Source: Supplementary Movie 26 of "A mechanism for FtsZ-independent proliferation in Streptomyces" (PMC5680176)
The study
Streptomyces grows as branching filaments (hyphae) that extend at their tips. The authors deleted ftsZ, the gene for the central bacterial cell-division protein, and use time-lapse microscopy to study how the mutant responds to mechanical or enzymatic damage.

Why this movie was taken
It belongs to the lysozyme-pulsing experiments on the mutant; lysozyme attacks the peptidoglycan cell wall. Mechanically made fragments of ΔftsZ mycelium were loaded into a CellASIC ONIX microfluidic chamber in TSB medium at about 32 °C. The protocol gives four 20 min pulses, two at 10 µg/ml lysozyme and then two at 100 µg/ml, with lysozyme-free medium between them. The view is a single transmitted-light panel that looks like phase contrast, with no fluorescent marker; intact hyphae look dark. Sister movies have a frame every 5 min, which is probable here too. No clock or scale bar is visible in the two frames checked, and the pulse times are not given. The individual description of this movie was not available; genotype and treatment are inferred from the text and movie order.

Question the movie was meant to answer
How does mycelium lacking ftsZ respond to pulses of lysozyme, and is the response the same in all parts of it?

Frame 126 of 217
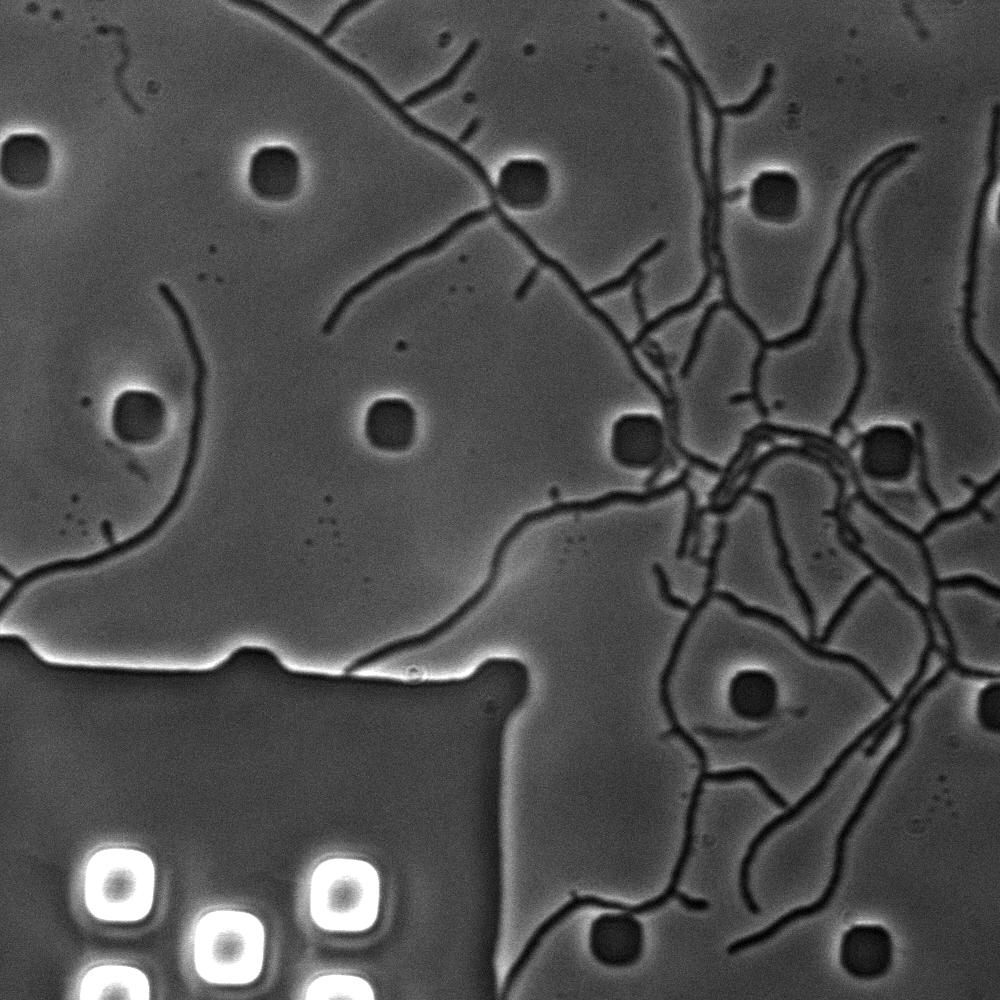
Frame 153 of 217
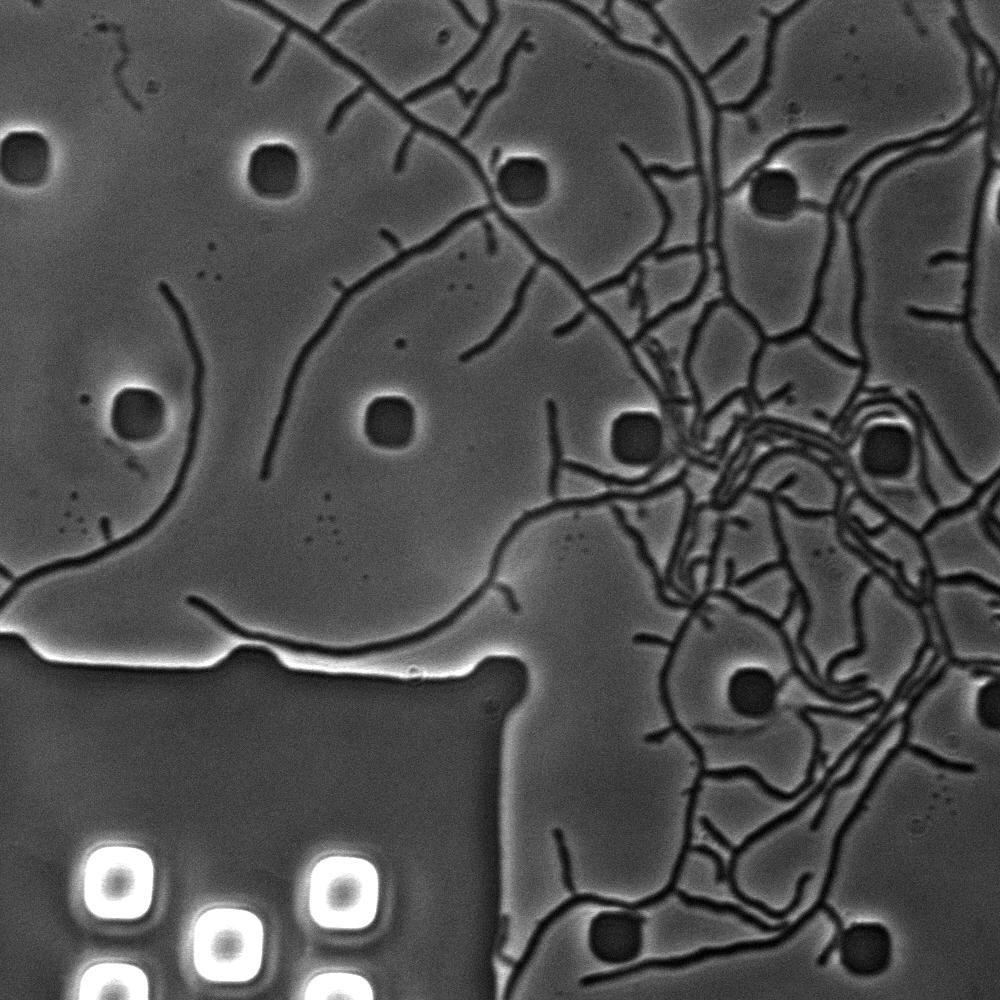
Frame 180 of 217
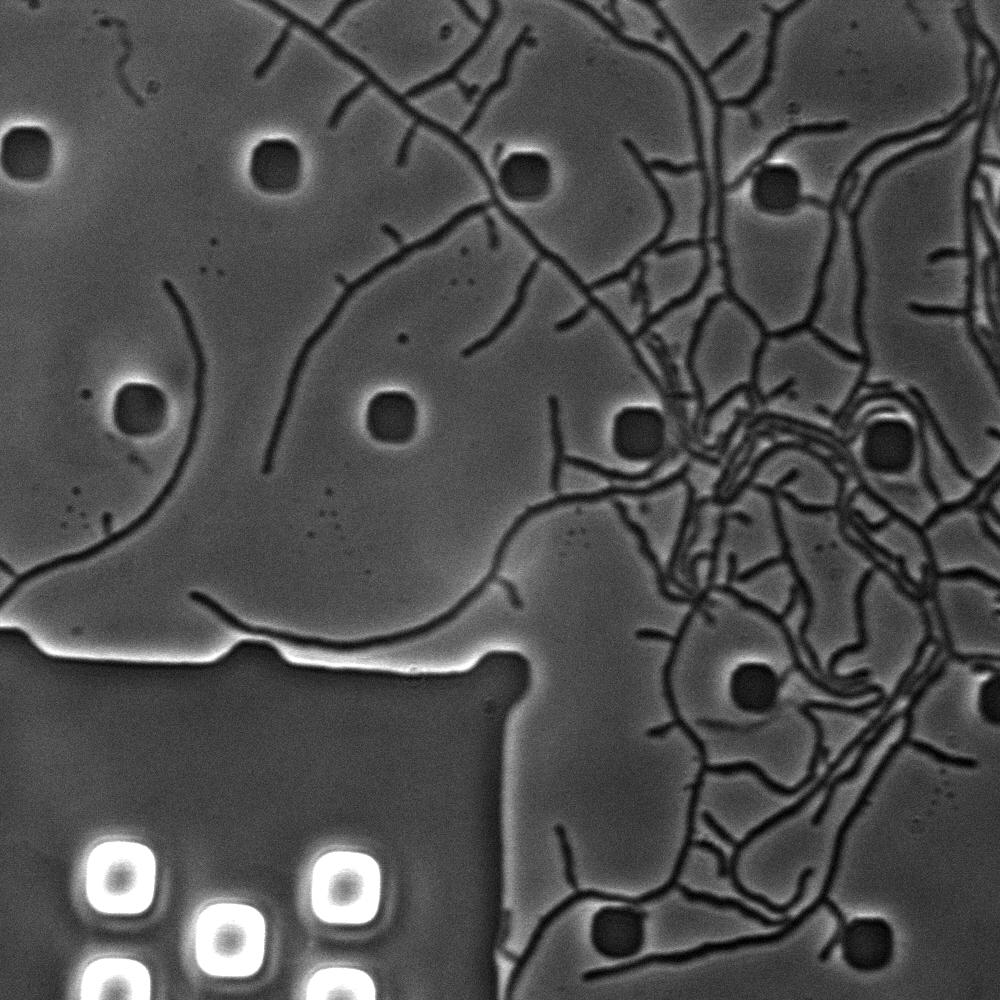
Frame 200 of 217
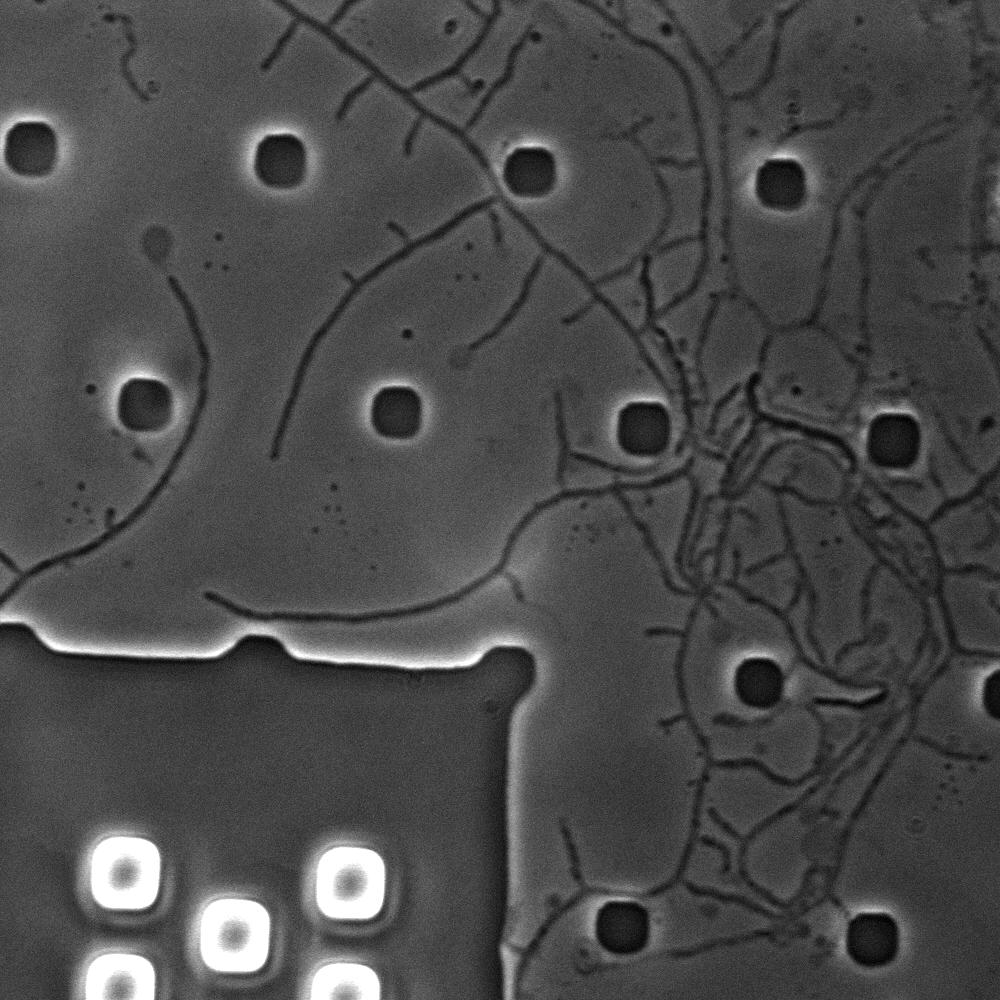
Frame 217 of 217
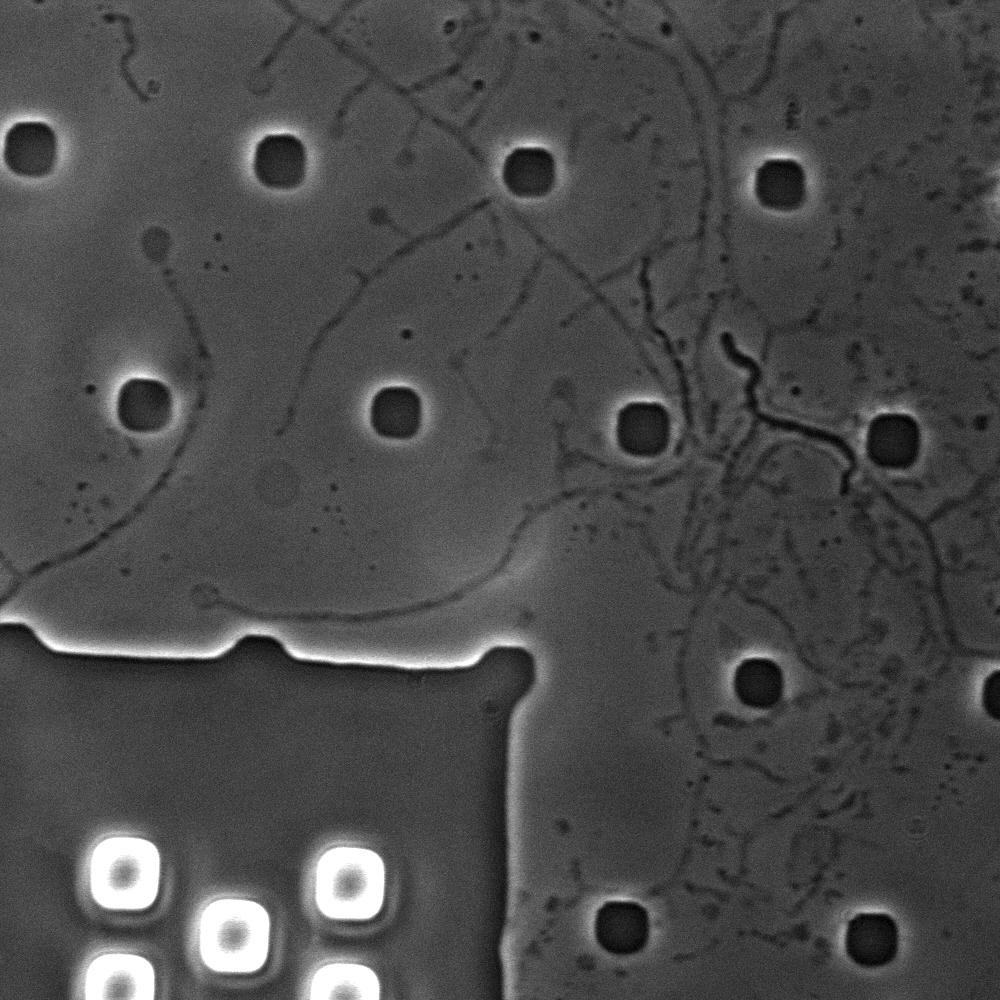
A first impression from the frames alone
One sealed segment outlives the lysis around it and regrows from both ends without FtsZ. Frames show one strikingly dark stretch beside emptied hyphae at frame 200, extending at both ends by 217, with no other segment in view visibly regrowing. Hyphae without FtsZ make no ordinary cross-walls, yet this stretch kept its contents at both ends. Established from other work: cross-membranes can form without FtsZ. Inference: seals at both ends isolated it from the leaking cytoplasm. A plug of coagulated cytoplasm, or membrane resealed after damage, is also possible.

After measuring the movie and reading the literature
A lone branch outlives its lysed bacterial colony
When lysozyme empties almost the whole visible network of a Streptomyces mutant lacking the division protein FtsZ, one young hypha, probably a side branch, stays full and regrows from its old tip and its other end, an event the authors already report.

No membrane or cytoplasmic marker was used, so how the survivor was sealed cannot be seen here. What can be seen is the event and its history.

The observation is real: one segment in one field. In this lysozyme-pulsed ftsZ deletion colony, lysis crossed the field from right to left in frames 197-203. One segment on the arch between the central and right-hand pillars stayed phase dark and then lengthened at both ends, at about 2.7 px per frame above and 1.15 below. A whole-field comparison found no other segment growing comparably, though a few others stayed fairly dark.

The first reader took it for a stretch sealed at both ends. Its history says otherwise. A kymograph shows a tip entering from the right about frame 115, running left between two older strands at 5.7 px per frame, turning up and stopping about frame 140, at the upper end that later regrew. So one end was a natural tip, closed all along. Only the other end, probably a branch base, needed to close. The join is hidden in the bundle, so a separate overlying hypha is not fully excluded.

This is the authors' own account. They state that clear survivors in Movies 22-26 were bounded by a tip and a branch site, label this movie a clear example, and draw the steps in Fig. 5. Figs 2i and 3a and Supplementary Figs 5b and 7 show whole-colony lysis, sister survivors and fragment regrowth. Among four other pulse movies opened, survivors clearly regrow in three (20, 22, 41) and do not measurably regrow in Movie 24; none was seen in Movie 16 under continuous lysozyme. I traced the origin of a survivor only here. Whether the base closed at lysis or earlier, by a cross-membrane as proposed from S. coelicolor, is untested.

One timing detail was not in the passages I read. Growth stopped at frames 141-142 and stayed near zero for about 55 frames; the survivor restarted at frame 199.6, within about one frame of the hyphae at its base emptying. Release from a leaking shared network could explain it. But the order fits only two of four movies measured: this one and Movie 22. Movie 20 does not test it and Movie 24 is against it. The left-edge hypha stopped about 20 frames before the rest, and a direct frame 143 versus 195 comparison is not clean. A pulse changing medium or flow is not excluded, since pulse times are not given. I put it at 15%. The main finding is confirmed but already published.

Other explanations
1) Seals at both ends of an intercalary stretch (first reader). Against: the upper end is where its own tip stopped at about frame 140. About 7%. 2) A separate later hypha lying over the network, never joined to it. For: it is a later hypha and the join is hidden. Against: its first visible position is inside the bundle (frames 114-115). About 15%. 3) Artefact of display, focus or drift. Against: registered frames, sustained growth at both ends. About 3%. Within the branch reading, how the base closed is open: resealing at lysis, an earlier cross-membrane (reported in S. coelicolor ftsZ mutants), or a cytoplasmic plug. For an earlier barrier: no visible loss of contents. Against: the authors saw whole-colony lysis in one step, 10 of 10 experiments at 100-1000 ug/ml, and no such structures in unlysed hyphae. Phase contrast cannot separate these.

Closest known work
Nearest: PMC5680176 (opened, source): same movie, same event, same tip-plus-branch-site account; nothing of the main finding is left as new, except that I trace this survivor's origin and timing. PMC4909990 (opened, passages): S. coelicolor ftsZ mutant has cross-membranes, one per about 7 um; FRAP on the marked strain shows wall-free ones can block GFP; proposed to prevent bleeding to death. Differs: no lysozyme survivor followed live in the passages read. PMC4990651 (opened, passages): FtsZ-independent membrane barriers in young hyphae; same difference. PMC8748795 (opened, passages): sepX mutant without cross-walls lyses often through the mycelium; no regrowing fragment in the passages read.

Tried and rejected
Old stretch of the arch: rejected, its path lay in a gap until frame 115. A second regrowing segment: none above 38 px, while the same measure finds 368 and 95 px at the survivor's ends. Narrow neck at the base: undecided, the last 10-15 px look pale before lysis but halos overlap. Complete stall between frames 143 and 195: the short-interval measure is near zero, but a direct frame 143 versus 195 comparison gives 6,077 new dark px; the largest patches lie at the chamber wall (624,357), beside a pillar (480,160) and at the right image edge, so I read them mainly as slow optical change and edge effects, but slow change at the right edge is not excluded. Restart at lysis as a rule: fits 2 of 4 movies, 1 against, 1 not testable.

